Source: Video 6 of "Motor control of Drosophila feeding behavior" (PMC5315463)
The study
The authors map the muscles and motoneurons of the proboscis, the feeding organ of adult Drosophila. They switch small sets of neurons on or off in living flies to test what those neurons do in proboscis movement.

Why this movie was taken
It is part of a screen of Gal4 driver lines, preselected for expression in the subesophageal zone, the brain region that holds the proboscis motoneurons. The adult fly (GMR26A01-Gal4 > UAS-TrpA1) makes the heat-activated cation channel TrpA1 in the neurons of this line, so warming should activate them. The fly is mounted on a glass coverslip in a temperature-controlled chamber and filmed from the side with an ordinary colour camera; there is no fluorescent marker. Side-view sequences follow one another at 22°C (control), 29°C (activation) and 22°C again, with the temperature printed at lower right. The caption mentions no sugar stimulus. Recording was at 25 or 50 frames per second; playback speed, elapsed time and scale are not given. The paper does not explain the paler second head at the left edge.

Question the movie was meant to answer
Does warming change the posture or movement of the proboscis, which part if any, and does any change reverse on cooling?

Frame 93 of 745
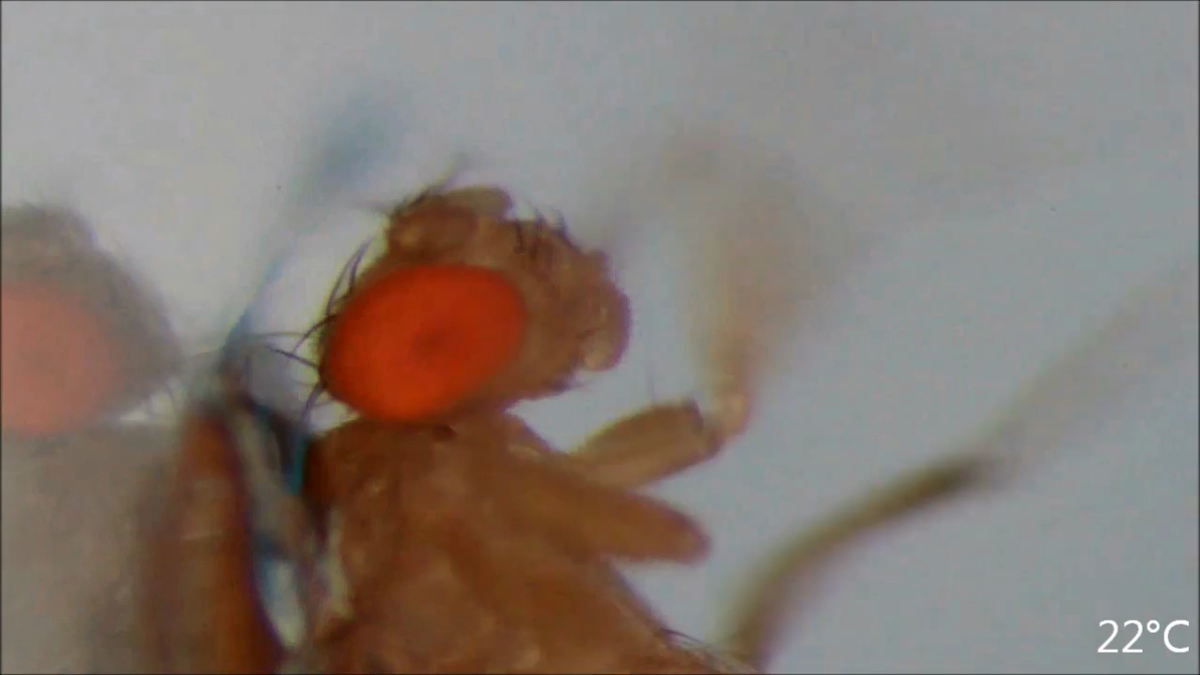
The adult fly's proboscis is a jointed feeding organ: a proximal rostrum, a middle haustellum and the labella at the tip. Motoneurons in the subesophageal zone drive its muscles, and different muscles swing the rostrum out, unfold the haustellum, extend or spread the labella, and fold everything back. In a hungry fly, sugar-sensing neurons on the legs or labella normally trigger this sequence. Here the experiment bypasses taste: TrpA1, with a threshold near 25°C (PMC5772361), is largely closed at 22°C and should open at 29°C, depolarising whichever neurons GMR26A01-Gal4 labels. The line may include interneurons as well as motoneurons, so a movement would not by itself identify the cell responsible.

At 22°C the proboscis is at rest. At rest the rostrum lies inside the head with the haustellum folded against it (PMC7316511), and here only a small creased lobe, probably the folded haustellum and labella, caps the mouthpart side of the head, opposite the neck bristles and below the antenna and face. No segment projects beyond it. That is the expected baseline without heat or a food stimulus, probably maintained by low extensor drive and retractor tone. The segments projecting in front of the thorax are legs, not mouthparts; the fan-shaped smear beyond one foreleg joint suggests that this leg is moving, so the fly is probably awake and active, although defocus could contribute.

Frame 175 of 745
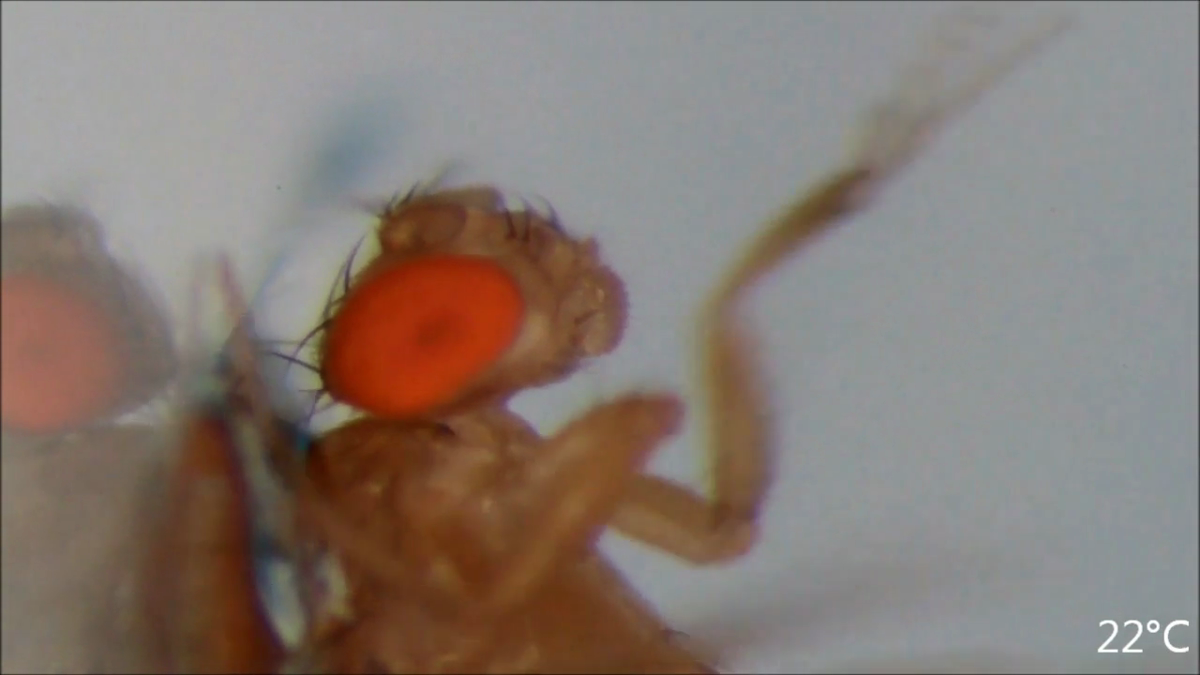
The fly is now clearly moving its legs while its proboscis stays folded, which settles the earlier question: the smear beyond the foreleg joint was real motion. One foreleg repeatedly stands its femur up in front of the head and swings it forward again, with the tibia and tarsus whipping past. The nearer leg reaches back past the neck or over the eye, and its tip meets its own pale mirror image beside the paler head, so that head is a reflection and the leg is at or close to the glass. This is probably searching or struggling by a mounted fly that can reach the glass with at least one leg, driven by leg motor circuits in the ventral nerve cord; brief grooming strokes are also possible.

The head barely shifts, and neither rostrum nor haustellum emerges from the mouthpart side, even as the legs pass nearby. Vigorous leg activity at 22°C therefore occurs without proboscis extension in this fly. Leg movement after warming could not by itself be credited to TrpA1, whereas a new proboscis posture would stand out from this baseline.

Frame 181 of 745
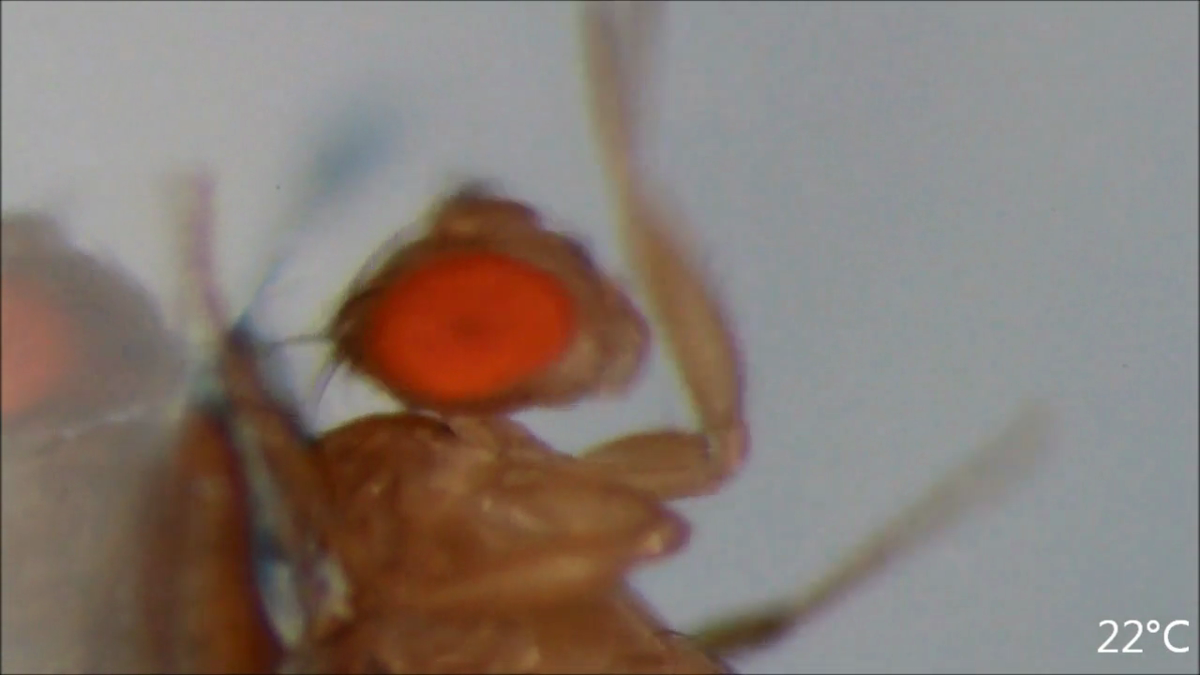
The fly's neck muscles now join the leg movement, while the proboscis stays retracted at 22°C. The head held nearly still as one foreleg swung in past the face and back out. It then turned abruptly, just as that foreleg came in again. The eye's long axis tipped by about 20 degrees so the mouthpart side dropped toward the thorax, the whole head moved away from the fly's back, and the bristles and face became foreshortened, suggesting a ventral bow with some twist. Neck motoneurons probably drove this turn. Head grooming is plausible because flies move the head toward their forelegs, but no clear rubbing contact is seen, so struggling remains possible.

The folded proboscis travels with the head without lengthening away from it, so a shifted mouthpart position alone cannot count as extension.

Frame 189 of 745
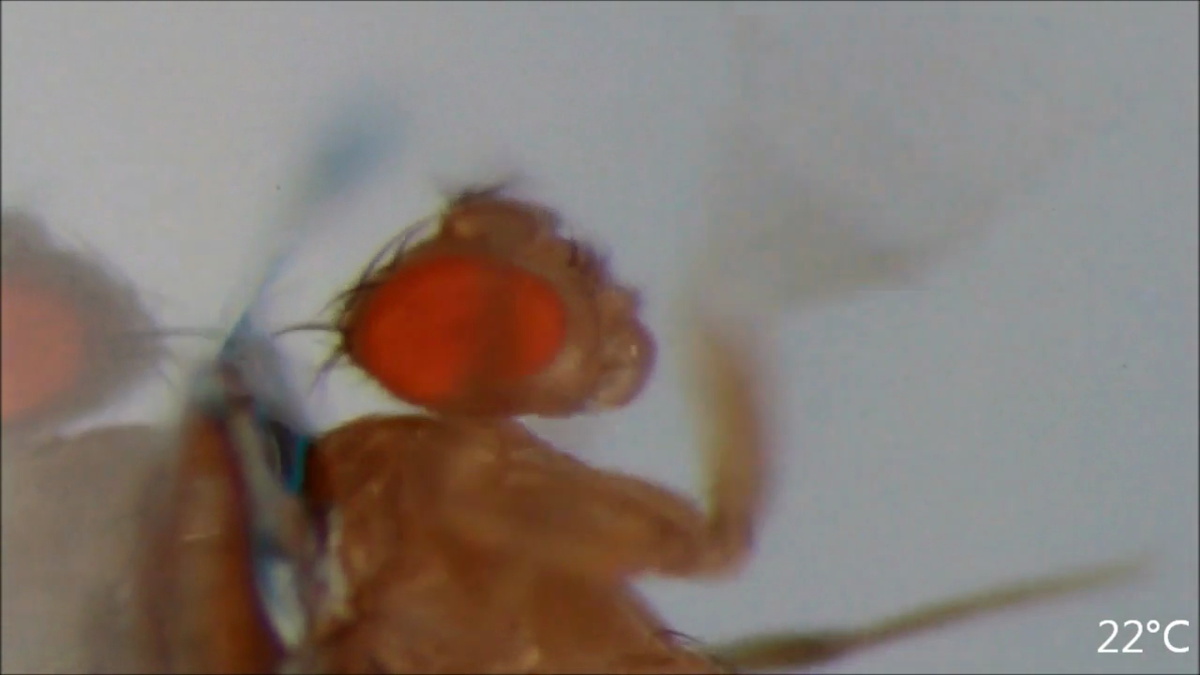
The fly's neck muscles first complete the bow and then begin to undo it, so the head moves independently of the proboscis. The eye's long axis tips a further ten degrees or so and the head moves a little farther from the fly's back; late in the interval the axis turns back, the head starts to return, and the bristle rows and face come back into profile. The reflected head changes in step.

Leg motor activity continues: the foreleg femur that stood beside the face swings forward, then a distal foreleg sweeps fast enough to smear into a fan ahead of the head while a blurred shaft crosses the eye, and a more posterior leg drops from view and returns stretched outward. No sustained rubbing is visible, so struggling or searching seems more likely than grooming.

The proboscis lobe looks rounder and stands out more, but the turning head is probably just exposing it. No rostrum swings out and no haustellum unfolds, so it remains retracted at 22°C.

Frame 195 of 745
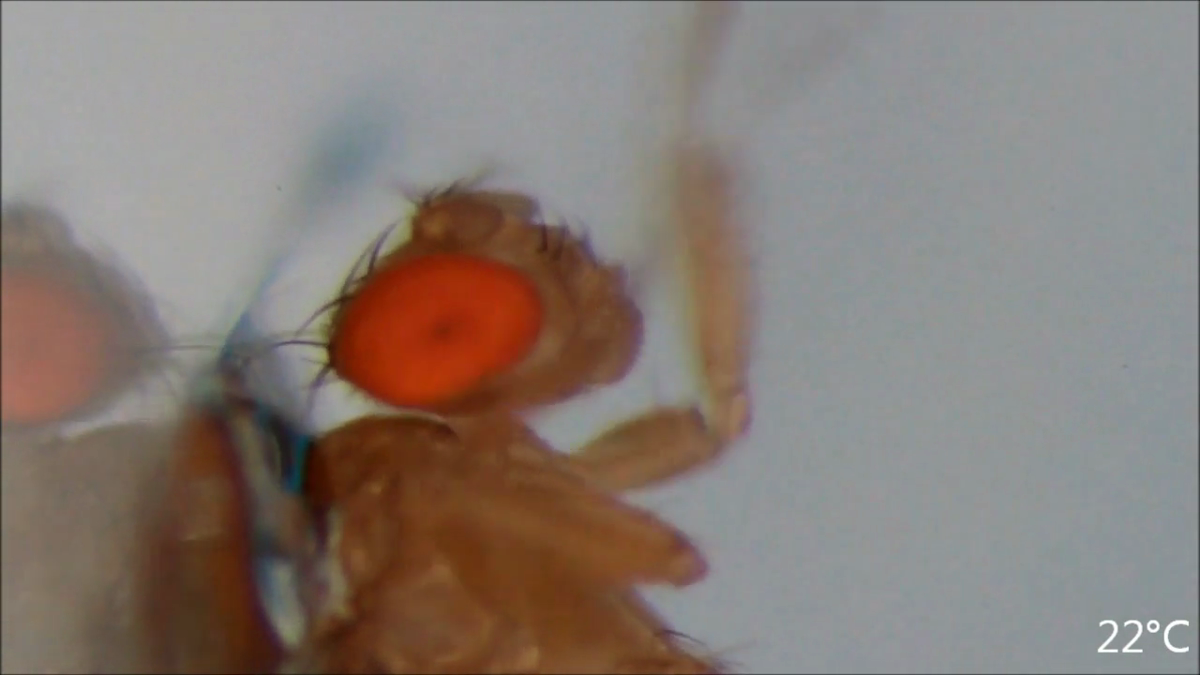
The fly's neck muscles continue to unwind the earlier bow, now tipping the head back. The mouthpart end of the eye's long axis rises by about ten degrees and the head shifts slightly toward the fly's back. This change builds gradually, so it is probably a sustained shift in neck motor drive rather than a jerk.

The legs keep moving fast. The forelegs switch between two arrangements within a frame or two: one coxa is swung apart from the other with its femur upright in front of the face, then the two overlap again, then they separate once more. A more posterior leg swings up and leaves view. This looks like repeated stepping or struggling driven by ventral nerve cord circuits.

The proboscis lobe travels with the head and ends less distinct, with its crease hidden, probably because the head turned. Neither rostrum nor haustellum emerges, so even combined neck and leg activity at 22°C leaves the proboscis folded.

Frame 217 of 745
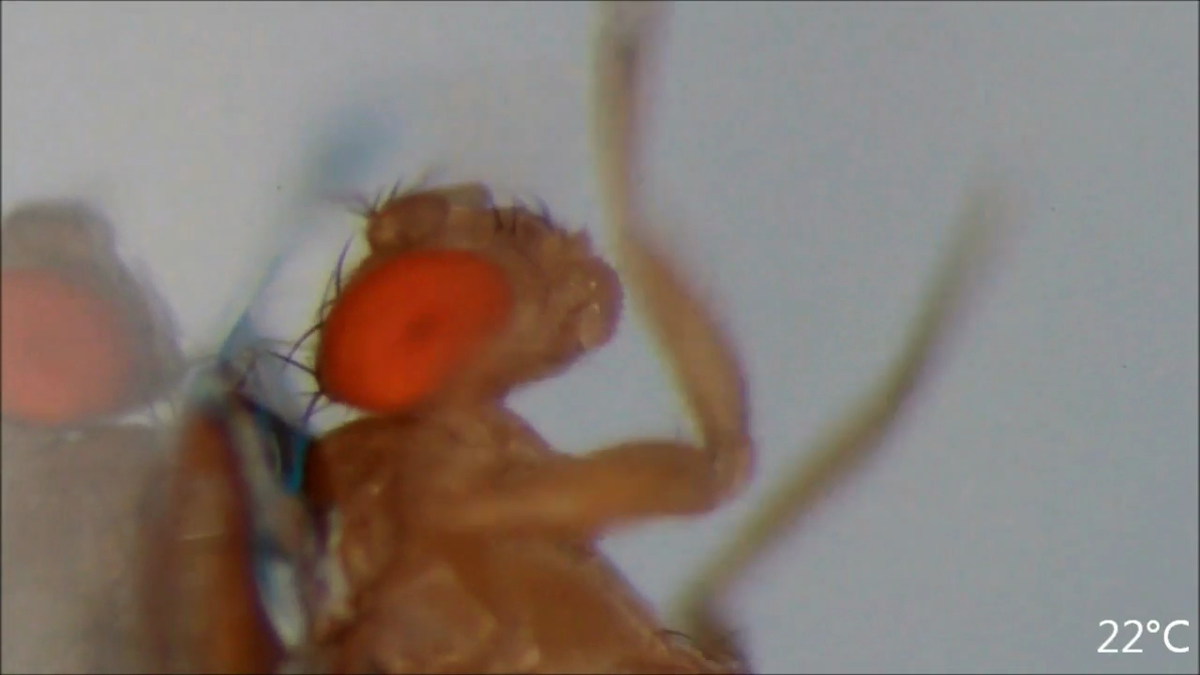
The fly's neck muscles carry the backward tilt further, while its proboscis stays retracted at 22°C. After a brief forward return, the mouthpart end of the head rises and the head moves back toward the fly's back, mostly late in the interval. The proboscis lobe rises with the head but stays about as far from the eye margin as before. Its crease returns to view as the head turns, so the neck, rather than a proboscis extensor, best explains the shift.

The farther foreleg repeatedly swings its femur up to the proboscis tip, overlaps its outline and withdraws, yet no extension follows; actual contact cannot be confirmed. The nearer foreleg folds back across the eye with its distal part above and behind the head, then leaves again. A more posterior leg stretches forward, drops, rises and drops again, then ends raised. These repeated swings support struggling or searching driven by leg circuits over a single grooming stroke.

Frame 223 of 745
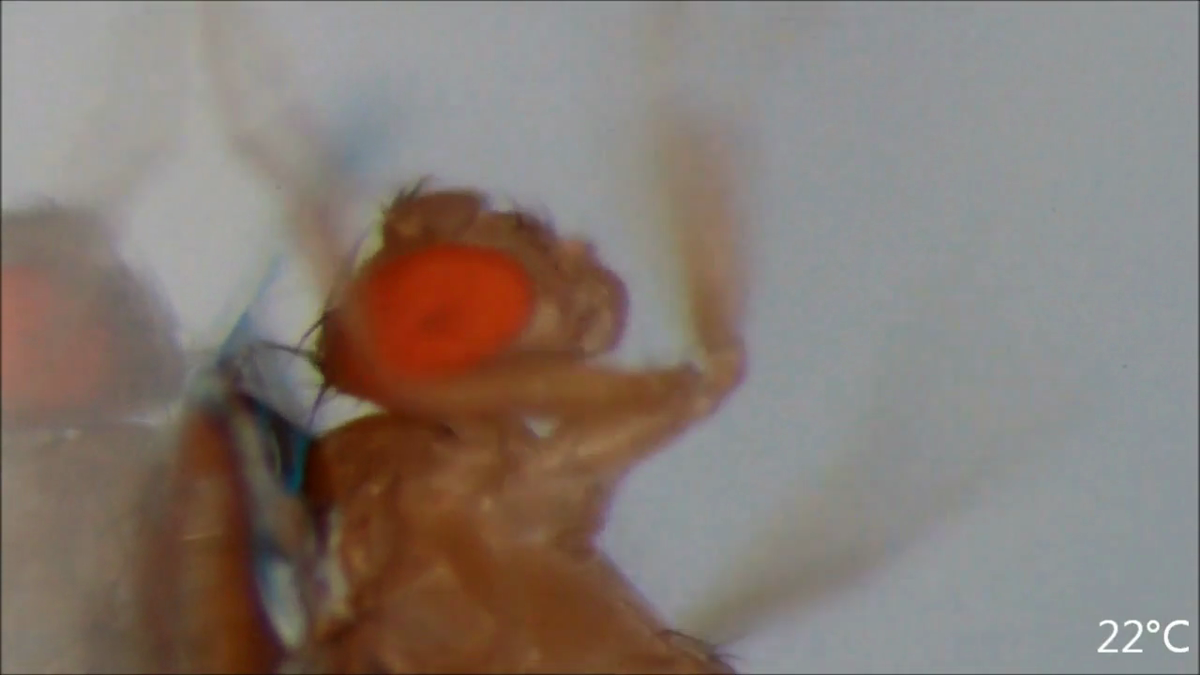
The fly again folds its nearer foreleg back over its head, which looks more like reaching for a surface than air-stepping. The femur lies across the lower eye while the tibia and tarsus pass behind the head. The tarsus and its pale mirror image converge above the head, so its tip is at or close to the glass. The fly may have a foothold here, although pushing is not proven. Eye grooming remains possible, but no repeated wiping stroke is seen.

The other foreleg moves independently with its femur upright, ending blurred as it swings, while a more posterior leg drops away and sweeps back as a blur. Late in the interval the head shifts forward and rises slightly from the thorax, driven by neck muscles or by pressure from the overlying leg. The proboscis stays folded at 22°C, even with a foreleg close beneath it.

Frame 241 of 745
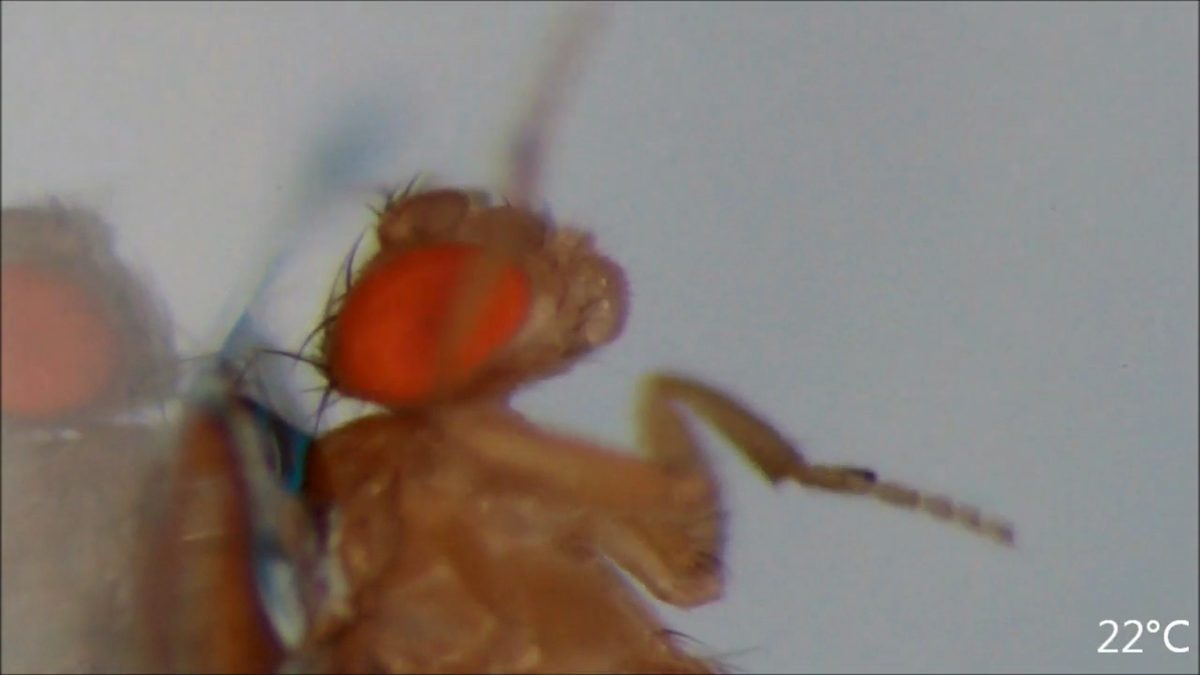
The male fly now uses his two forelegs independently, still with the proboscis folded at 22°C. The far foreleg first swings forward so fast that its femur blurs, then slows: the femur is held up while the tibia and tarsus sink steadily from pointing upward to below horizontal, as though knee extensor and flexor motoneurons were grading their output. The near foreleg lets go from behind the head, hooks back there within a few frames and then holds almost still, its tip again meeting its mirror image, which makes a real foothold on the glass more likely. At the end it abruptly sweeps forward, its blurred shaft crossing the eye with the tarsus above the head. This back-to-front pass over the eye could be a grooming stroke, though one stroke without proven contact could equally be release from the glass.

The dark patch on the first tarsal segment of the forelegs is probably a sex comb, hence "male". The proboscis lobe does not lengthen even as a leg passes over the face.

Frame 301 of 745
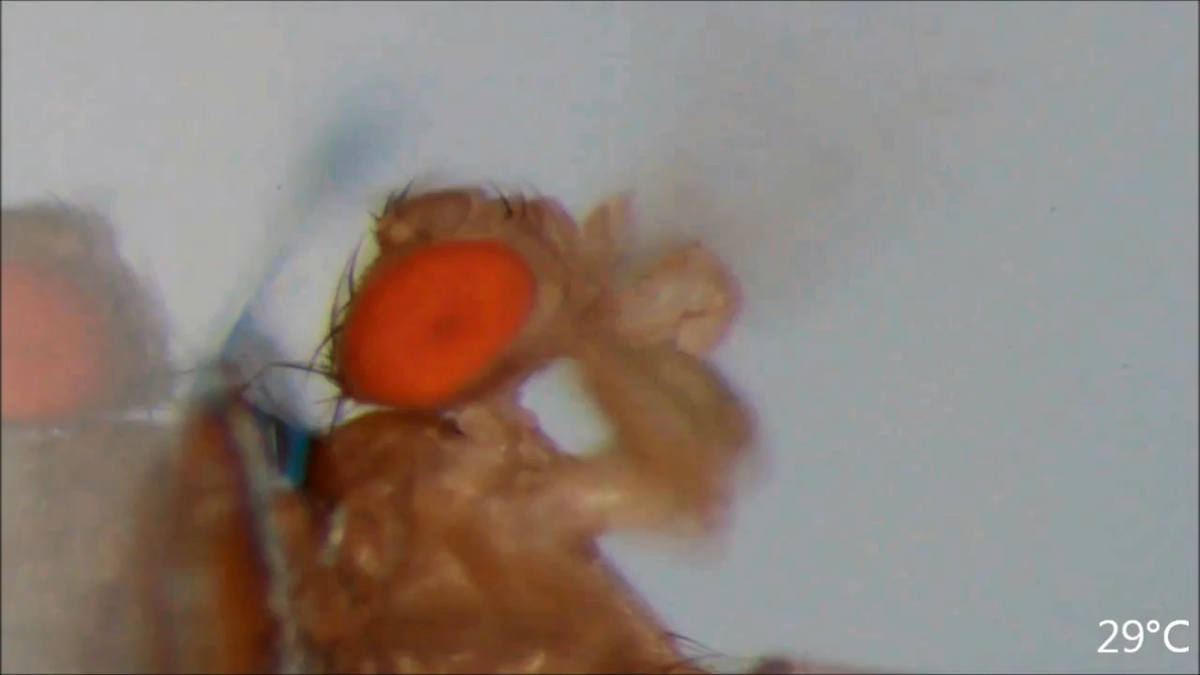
At 29°C the fly holds its proboscis out from the head, the first departure from the folded baseline. The haustellum has probably unfolded from the rostrum: the creased tip, likely the labella, now lies about twice as far from the eye while the eye's long axis differs by only about six degrees, so neck movement alone cannot explain it. A pale finger-like process now stands free beside it and is probably a maxillary palp, carried by the rostrum and uncovered when the haustellum swings away. The palp still rises close to the face, so the rostrum itself may have moved little, though a foreleg hides part of the proboscis base.

This fits TrpA1 depolarising neurons that drive haustellum extension, directly or through interneurons. In other work, activating motoneuron mn4 alone extends the haustellum without moving the rostrum (PMC7316511); whether this line labels that cell is not shown here. The recording cuts from 22°C to 29°C, so onset and speed are unseen, and heat or leg contact remain alternatives.

Just before the cut, at 22°C, the near foreleg completed its forward sweep and sank steadily and the far knee flexed before both nearly stopped, with the proboscis still folded. At 29°C a foreleg is raised against the mouthparts, its distal part blurred by fast movement.

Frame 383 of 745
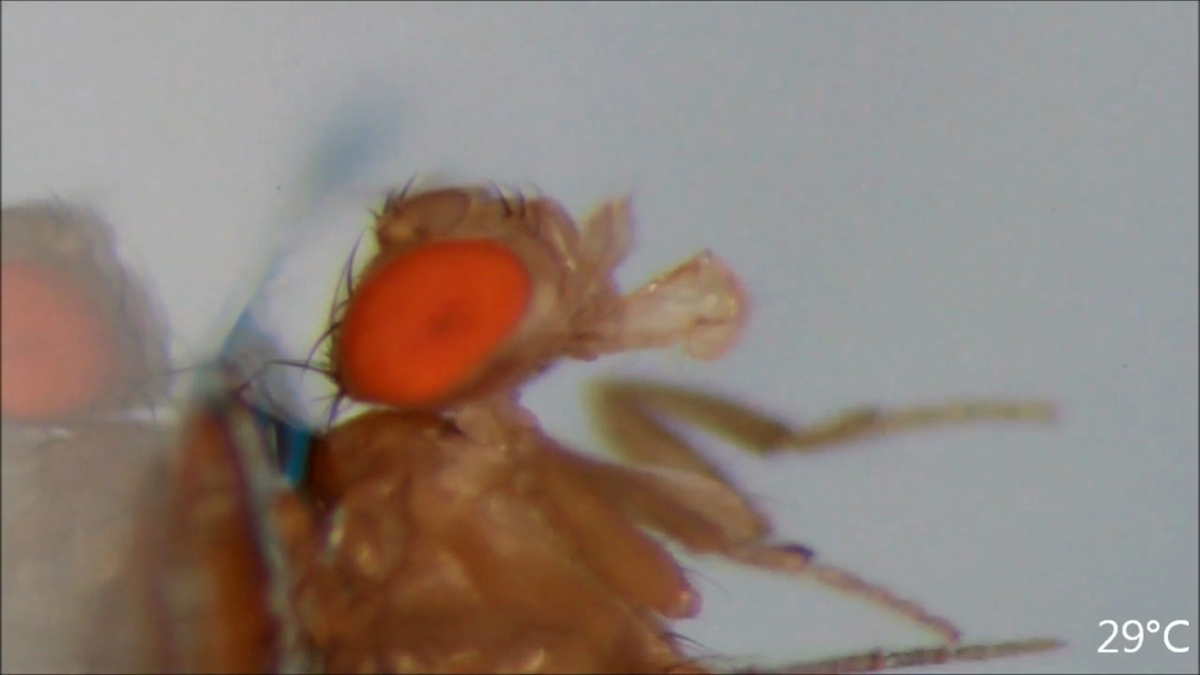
The fly keeps its proboscis out at 29°C as the legs slow down, so this is a held posture rather than one brief extension. The forelegs first beat around the head, one crossing the eye and mouthparts, then drop forward and nearly stop. The far tibia sinks steadily from behind the proboscis to below it, leaving clear space on its ventral side. The proboscis does not fold back, so a leg is not propping it up, and ongoing contact is unlikely to be the cause.

With the legs away, the moving part is clear: the haustellum stands out as a pale wedge that narrows at a joint near the head and carries the creased labella at its end. The palp rises beside the face and no rostrum bulges out of the head. That is nearly the opposite of the same study's 18B07 > TrpA1 fly, whose rostrum swings out with the palps while the haustellum stays folded up. The driven movement here is therefore mainly haustellum extension; slight rostrum protraction cannot be excluded.

Tonic depolarisation by TrpA1, keeping a haustellum extensor active, fits this persistence better than a feeding bout with repeated extensions. Heat itself remains a possible cause. The tip shifts only slightly, and the labella show no clear spreading.

